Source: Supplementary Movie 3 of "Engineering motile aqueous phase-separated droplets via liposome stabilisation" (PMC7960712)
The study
The authors make cell-free, all-water emulsions in which dextran-rich droplets sit in a polyethylene glycol (PEG)-rich solution, coated with small lipid vesicles (liposomes). They test how the coating affects droplet stability and how droplets respond to a polymer gradient.

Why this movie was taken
It is one of three recordings of the basic water-addition experiment. In the general protocol, 100 µl of emulsion (0.10 mg/ml liposomes, mainly the charged lipid DOPG with 1.5 mol% PEG-lipid) is left for 1 h in a chamber 10 mm wide, then 50 µl of pure water is added at one side. The side used here is not marked. Single panel, fluorescence, grey scale: white is the rhodamine-labelled lipid, so it shows liposomes, not the dextran or the whole droplet. The clock appears to be min:s, 00:00 to 04:02, about 2 s per frame; its zero relative to water addition is not stated. Scale bar 100 µm.

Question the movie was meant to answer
After water is added at one side, what happens, if anything, to the droplets and to the liposomes on their surface?

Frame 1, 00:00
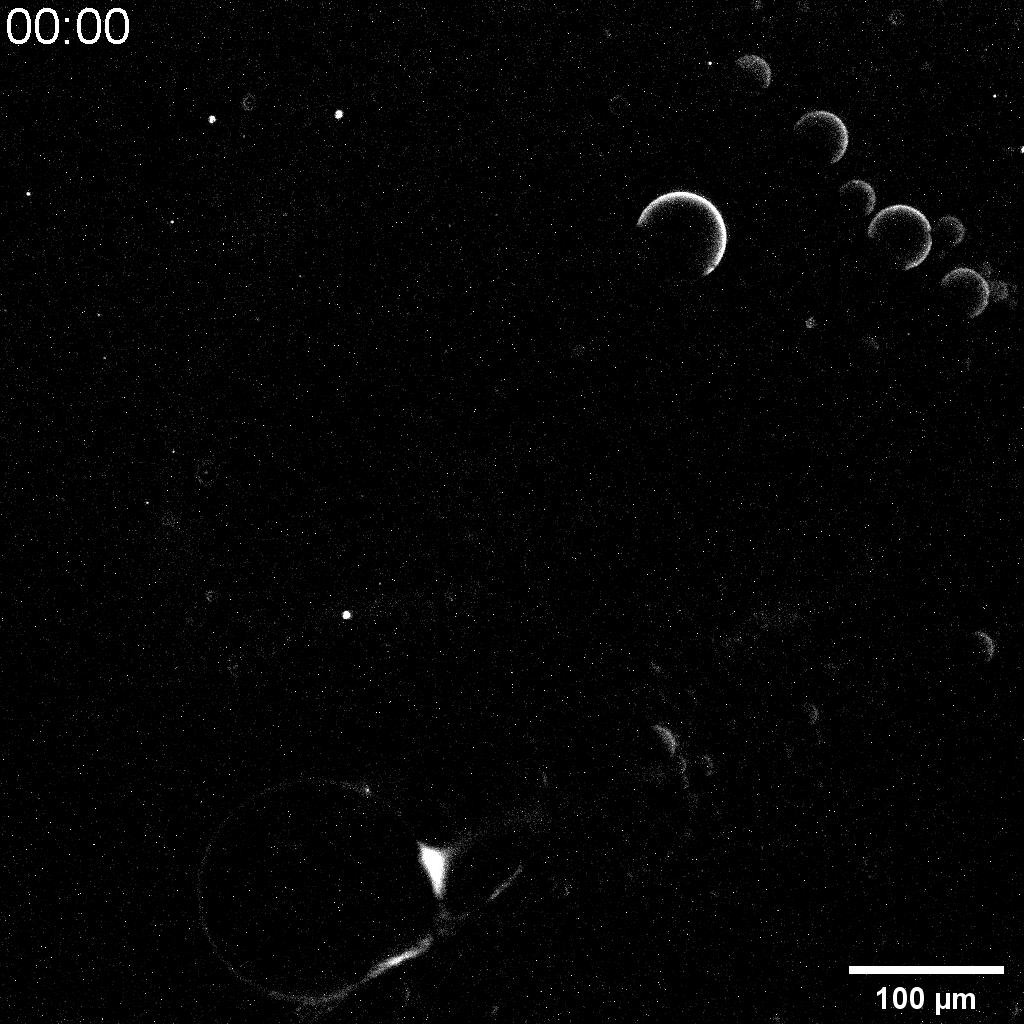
This cell-free system consists of dextran-rich water droplets in a PEG-rich water phase, separated because the two polymers demix. Such interfaces have very low tension and no membrane of their own. In related all-water emulsions, particles or vesicles adsorb there and slow coalescence, with the negative charge of DOPG and the PEG-lipid brush helping to keep liposomes apart. The liposomes are not fused into a bilayer, so the coat can probably slide over the droplet. Adding water at one side should dilute the polymers there and set up a gradient, which tests whether the droplets move and whether their coat stays uniform.

The droplets are already polarised at clock zero. On the most clearly seen one, about 60 µm across, rhodamine-lipid forms a bright cap ending abruptly, leaving the rest of the surface nearly bare of detectable liposomes. Its separate neighbours carry caps facing broadly the same way, which favours a shared external cue over random patchy coating, so water has probably already acted; the frame cannot show which side it came from. A droplet about 150 µm wide has only a faint rim, with dense lipid on one flank and in a wedge beside it, perhaps liposomes crowded between touching droplets. Motion cannot be judged yet.

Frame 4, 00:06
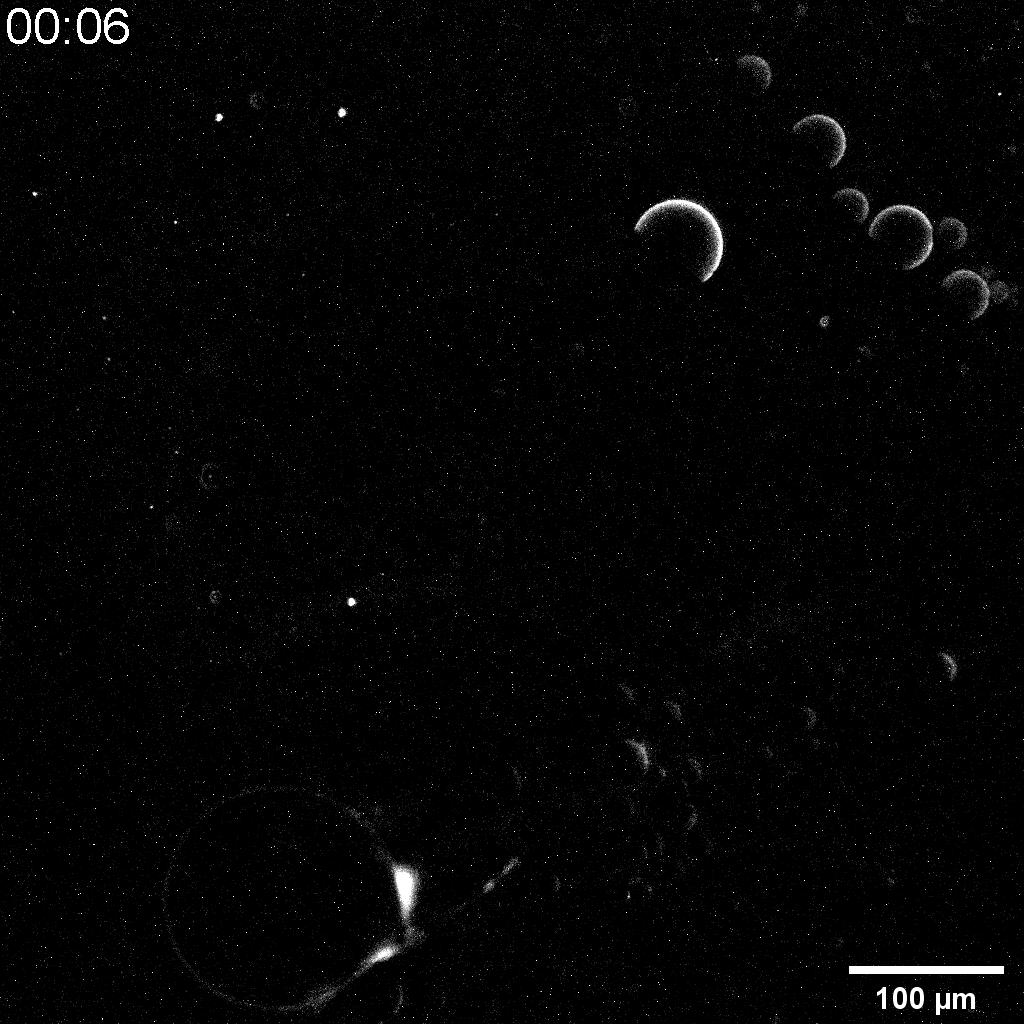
The droplets are migrating with their bare side leading and their liposome caps trailing. The wide, faintly rimmed droplet and the small capped droplets nearby travel about 20–25 µm in 6 s, roughly 4 µm/s. The 60 µm droplet creeps about 5 µm the same way, while some of its neighbours barely move. Several rhodamine-bright specks shift the opposite way, so stage drift or one uniform current cannot explain the motion, though flows differing with place or depth could contribute.

The caps keep their orientation and extent, as expected if continued forcing balances their spreading. Probably, uneven interfacial tension across the polymer gradient drives surface flow toward the rear, pushing the droplet forward and sweeping liposomes backward; drag past the surrounding fluid could also compact them. On the wide droplet, a faint lipid patch appears to slide along the rim toward the dense wedge, which fits rearward transport. The wedge travels with that droplet, so it is held there rather than fixed to the chamber.

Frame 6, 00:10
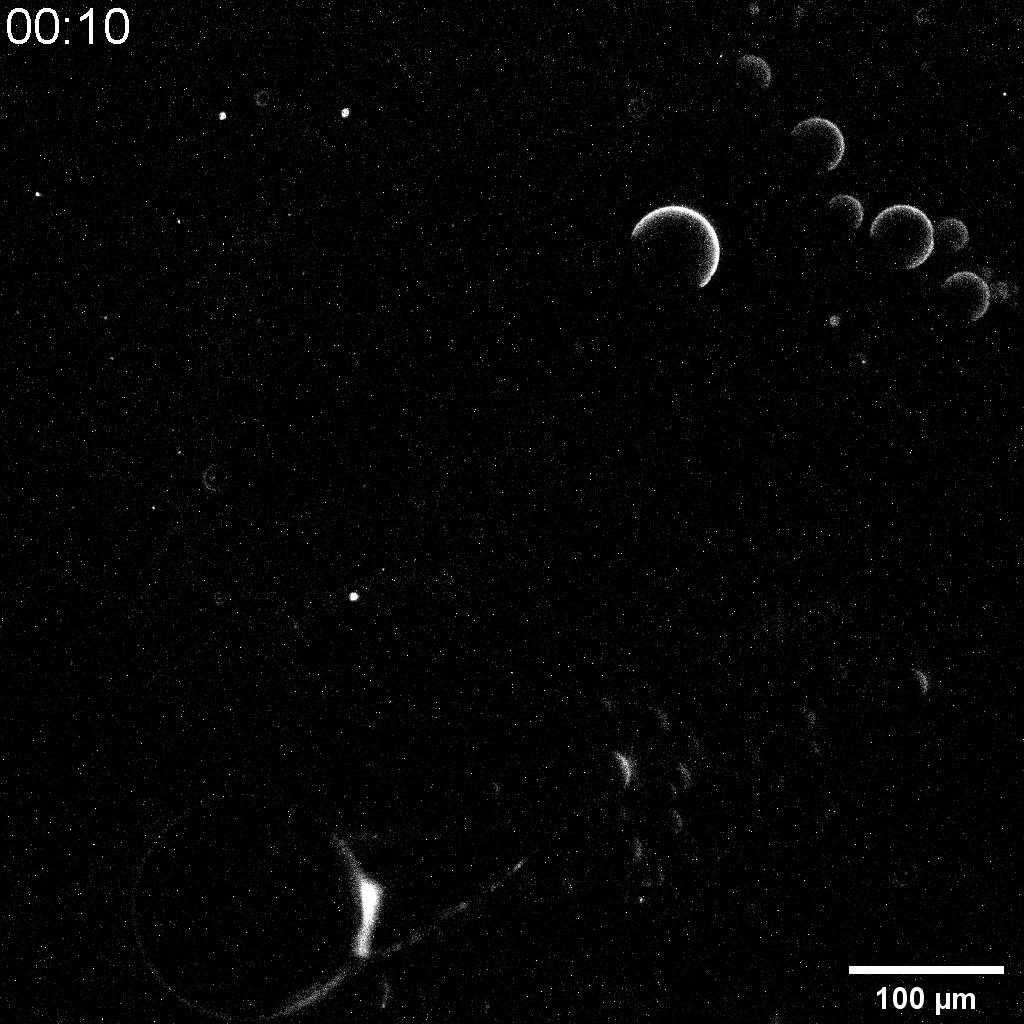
The wide droplet keeps migrating bare side first, and the dense liposomes behind it are being reorganised by the motion. Its leading edge advances about 20 µm in 4 s, roughly 5 µm/s, while the rear wedge travels about 25 µm, most of it in the second half. The wedge and the separate bright patch below it become one elongated band, and the lipid further along the flank thins into a smooth, dimmer layer. The coat is therefore mobile and can be gathered or spread without detaching.

A faint, beaded lipid strand now runs about 100 µm behind the wedge. Its far end stays almost in place as the droplet withdraws, so liposomes are probably being drawn into a trailing thread, though it could mark contact between neighbouring, nearly bare droplets.

Small capped droplets nearby move the same way at 3–5 µm/s. The 60 µm droplet creeps at about 1 µm/s with its cap unchanged, and specks still drift oppositely, so forcing or flow remains uneven.

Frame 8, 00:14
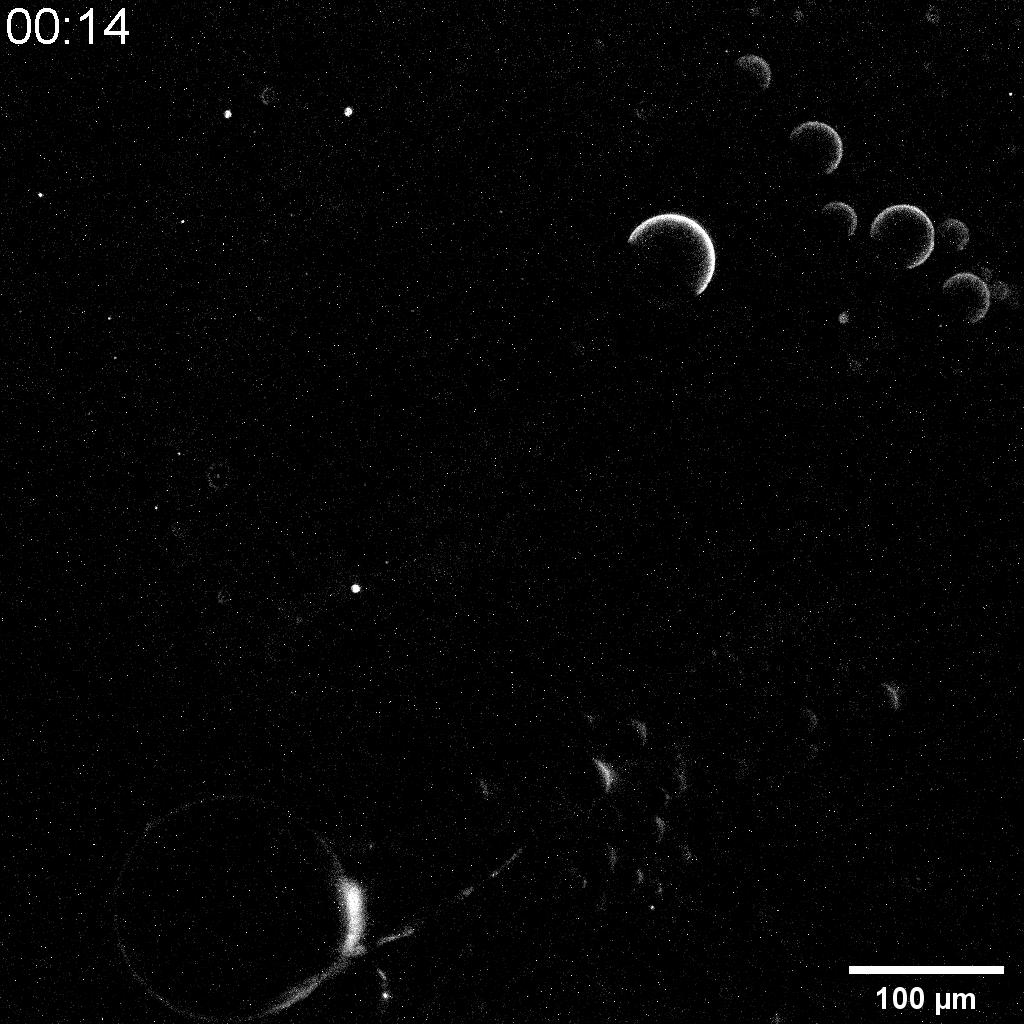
The wide droplet keeps moving bare side first, and its rear liposome mass is changing from an angular wedge into a smoother cap. Its leading edge and dense rear lipid both advance about 12 µm in 4 s, roughly 3 µm/s, so the droplet shifts as a unit. The band becomes more even and bows outward along the rear surface while the flank above it dims, consistent with lipid sliding rearward and packing against a rounded interface, though a small focus change could contribute.

The trailing strand, still nearly continuous at 00:12, has become uneven: a short bright piece near the droplet, then beads and a faint far segment. It is probably stretching and breaking up as the droplet withdraws, but a contact line between almost unlabelled droplets remains possible.

Small capped droplets nearby advance at about 3–5 µm/s, the 60 µm droplet at 1–2 µm/s, with caps still rearward. Specks still drift the other way, suggesting a return flow.

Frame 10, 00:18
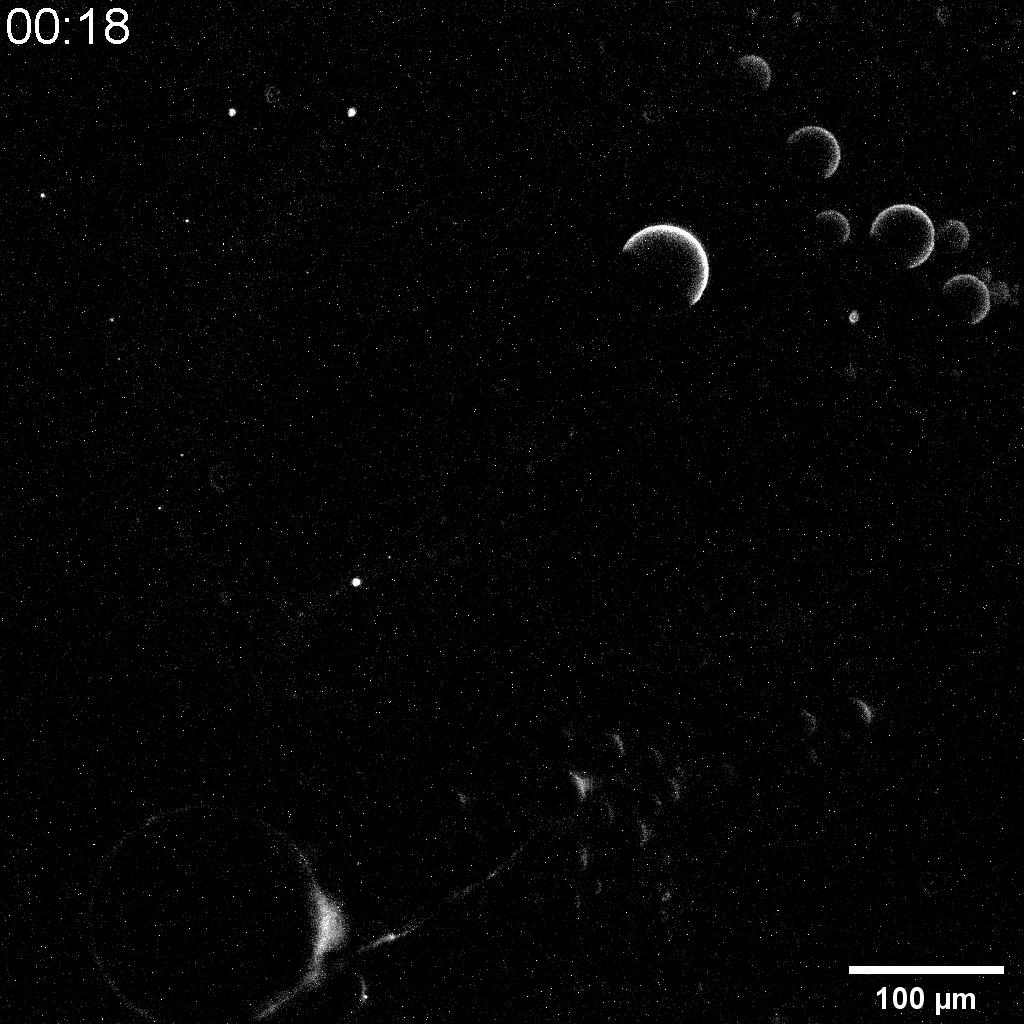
The rear lipid mass has lost the smooth cap shape noted at 00:14, so that rounding was temporary. As the wide droplet moves on about 15 µm in 4 s, still bare side first, the liposomes bulge into a broader, dimmer, rear-pointing wedge. Its inner edge keeps up with the droplet while its outer tip lags. Probably the dense lipid is being drawn out by trailing flow, or it fills the corner where nearly unlabelled droplets meet. A small capped droplet behind is also gaining a three-cornered patch, which would suit such a junction.

The strand now reads as one faint, curved line reaching farther back, which weakens my suggestion that it was breaking up. It holds its place while its near end lengthens toward the departing droplet, fitting either a drawn-out thread or a contact line.

Small capped droplets nearby still move at 4–5 µm/s and the 60 µm droplet at about 2 µm/s, its cap unchanged, while one larger capped neighbour hardly moves. Forcing remains uneven.

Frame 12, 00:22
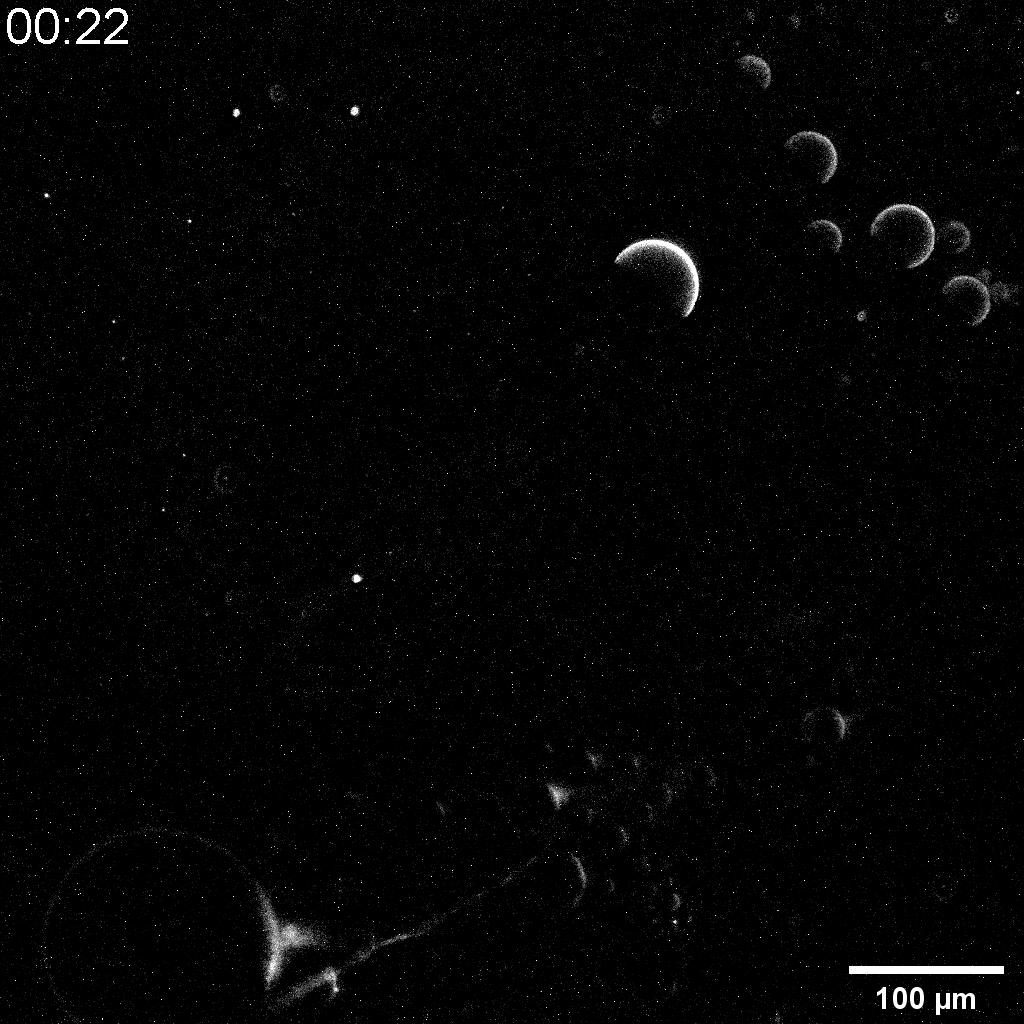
The wide droplet is speeding up: its bare front and the inner edge of its rear liposome mass both move about 30 µm in 4 s, roughly 7 µm/s. As it goes, the mass becomes a concave, three-pointed star with a diffuse tail and parts from the lower band, which now lines up with the long strand. Liposomes probably fill the corner between rounded, almost unlabelled droplets, so I now favour a contact line over a drawn-out thread, though trailing flow could still shape the tail.

In a small group farther behind, a rear cap closes on the one ahead by 00:20; by 00:22 a single outline about 25 µm wide carries one rear cap. This could be coalescence, but overlap or a focus change is not excluded. A longer arc also appears near the strand's far end, with the same uncertainty.

The 60 µm droplet quickens slightly to nearly 3 µm/s, its cap intact; its larger neighbour remains still.

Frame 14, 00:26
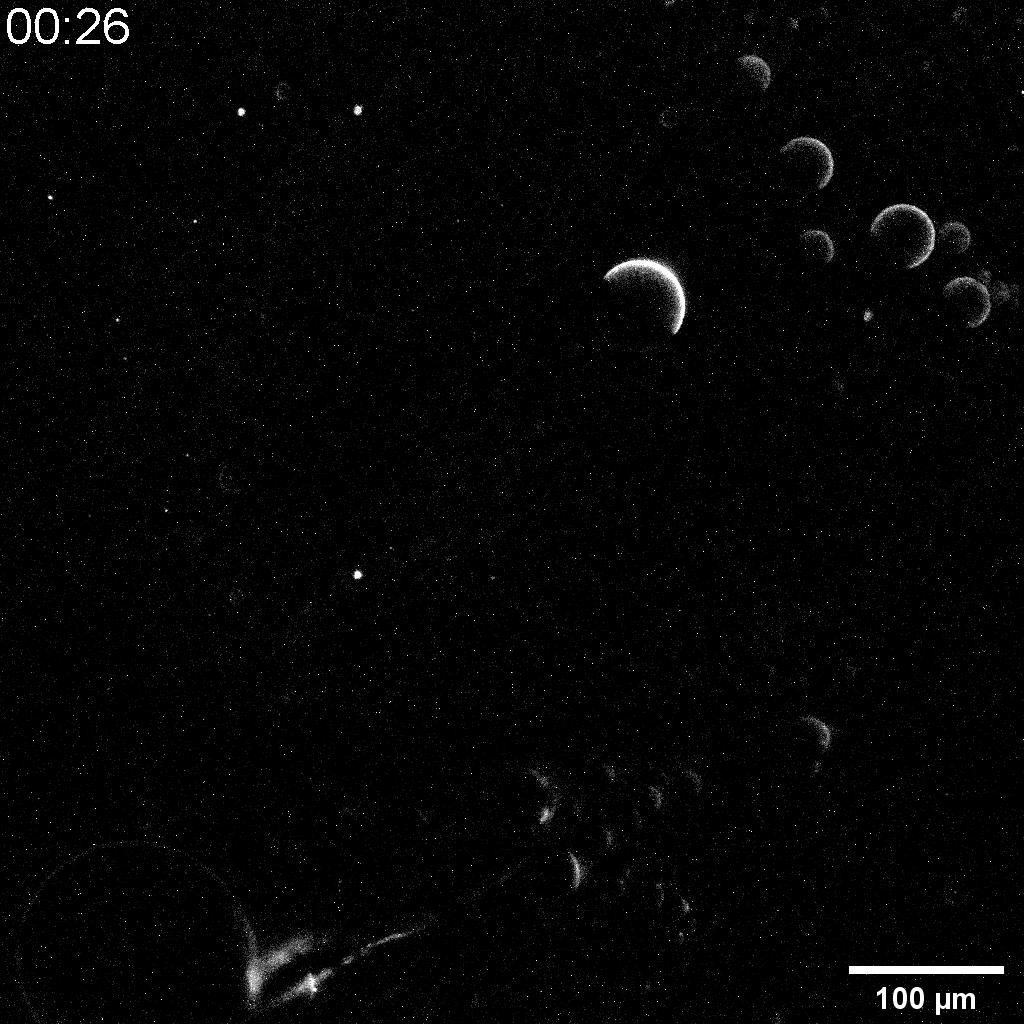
The 60 µm droplet has been accelerating: it moves about 8 µm in each 2 s step, or 4 µm/s, up from nearly 3. Its travel is directly opposite its cap, whose sharp ends have been creeping rearward: the cap now covers about 200° of the rim, against about 230° at clock zero. Gradual gathering of the coat alongside quicker motion suggests that the same external cue drives both, with stronger forcing or an outward-moving gradient raising the speed. Neighbours farther behind move at only 1–2 µm/s and the larger one stays still, so capping alone does not predict speed. Specks still creep the opposite way.

The small pair that came together by 00:22 very probably coalesces. A single arc runs from the front of the joint outline to its rear cap at 00:24, then gathers by 00:26 into one longer rear crescent, so the front droplet's liposomes appear to slide back over the merged surface. Mobile coats evidently do not always prevent fusion.

The wide droplet slows to about 5 µm/s. Its star-shaped lipid mass, which I described as parting from the lower band, now rejoins it at the droplet's rear, forming two arms around a dark gap and favouring a contact line. Behind it, a three-cornered patch becomes a longer arc, suggesting junction rearrangement.

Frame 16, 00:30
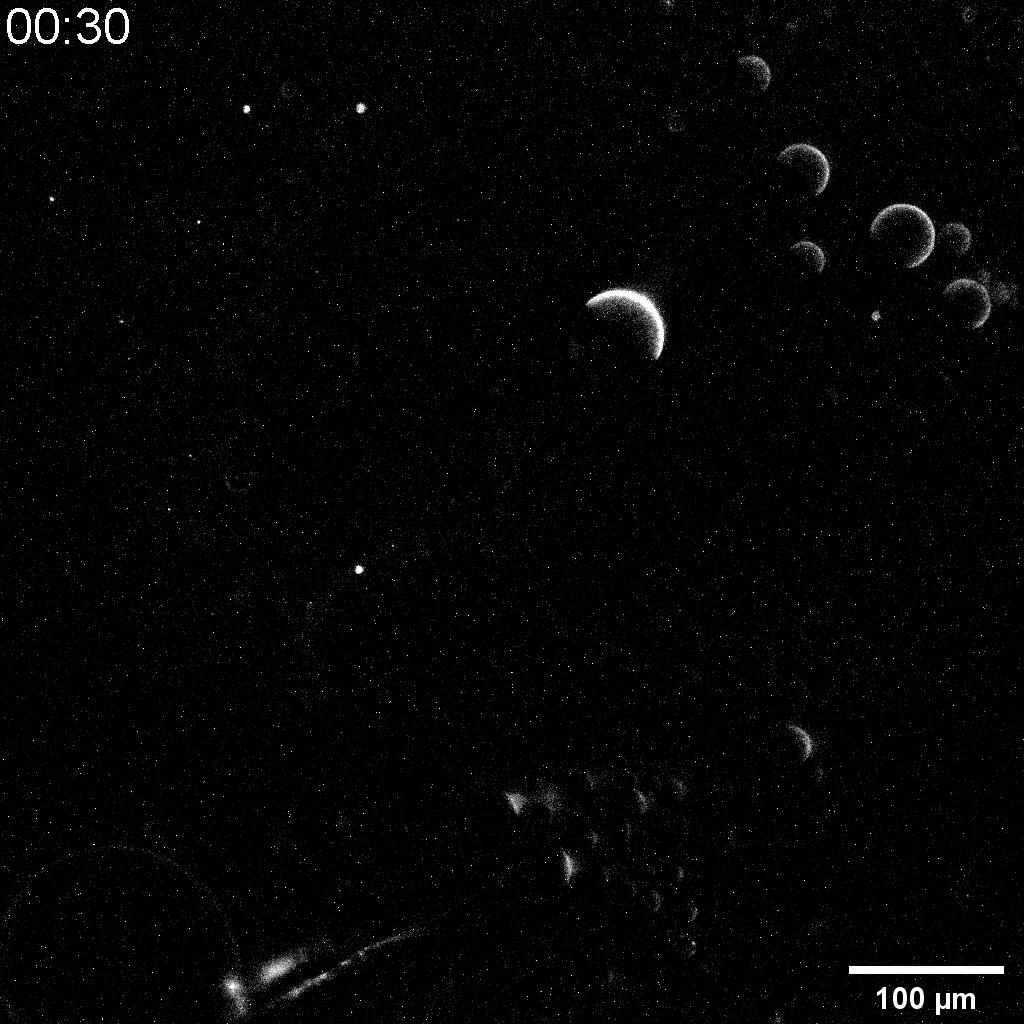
The 60 µm droplet keeps accelerating while its liposomes are drawn farther to the rear. It travels about 23 µm in 4 s, nearly 6 µm/s against 4 before, still directly opposite its cap. The cap's span falls from about 200° to 185° of the rim, and it looks thicker, with haze inside and a faint veil behind; liposomes may be packing more deeply or beginning to shed, although a shift of focal plane could look the same. The small neighbour just behind moves at about 2 µm/s, a larger one farther back at about 1, and the largest is still. Since size does not rank these speeds, local gradient strength probably matters more.

The wide droplet withdraws at about 4 µm/s. Its rear lipid, still joined at 00:28, has divided by 00:30 into a spot on the rim and a separate patch behind, as the flank dims. That suggests a contact zone coming apart, though a link may lie out of focus.

In the small group, the arc gathers into a compact three-cornered patch, so junctions there are still rearranging, without resolved fusion.

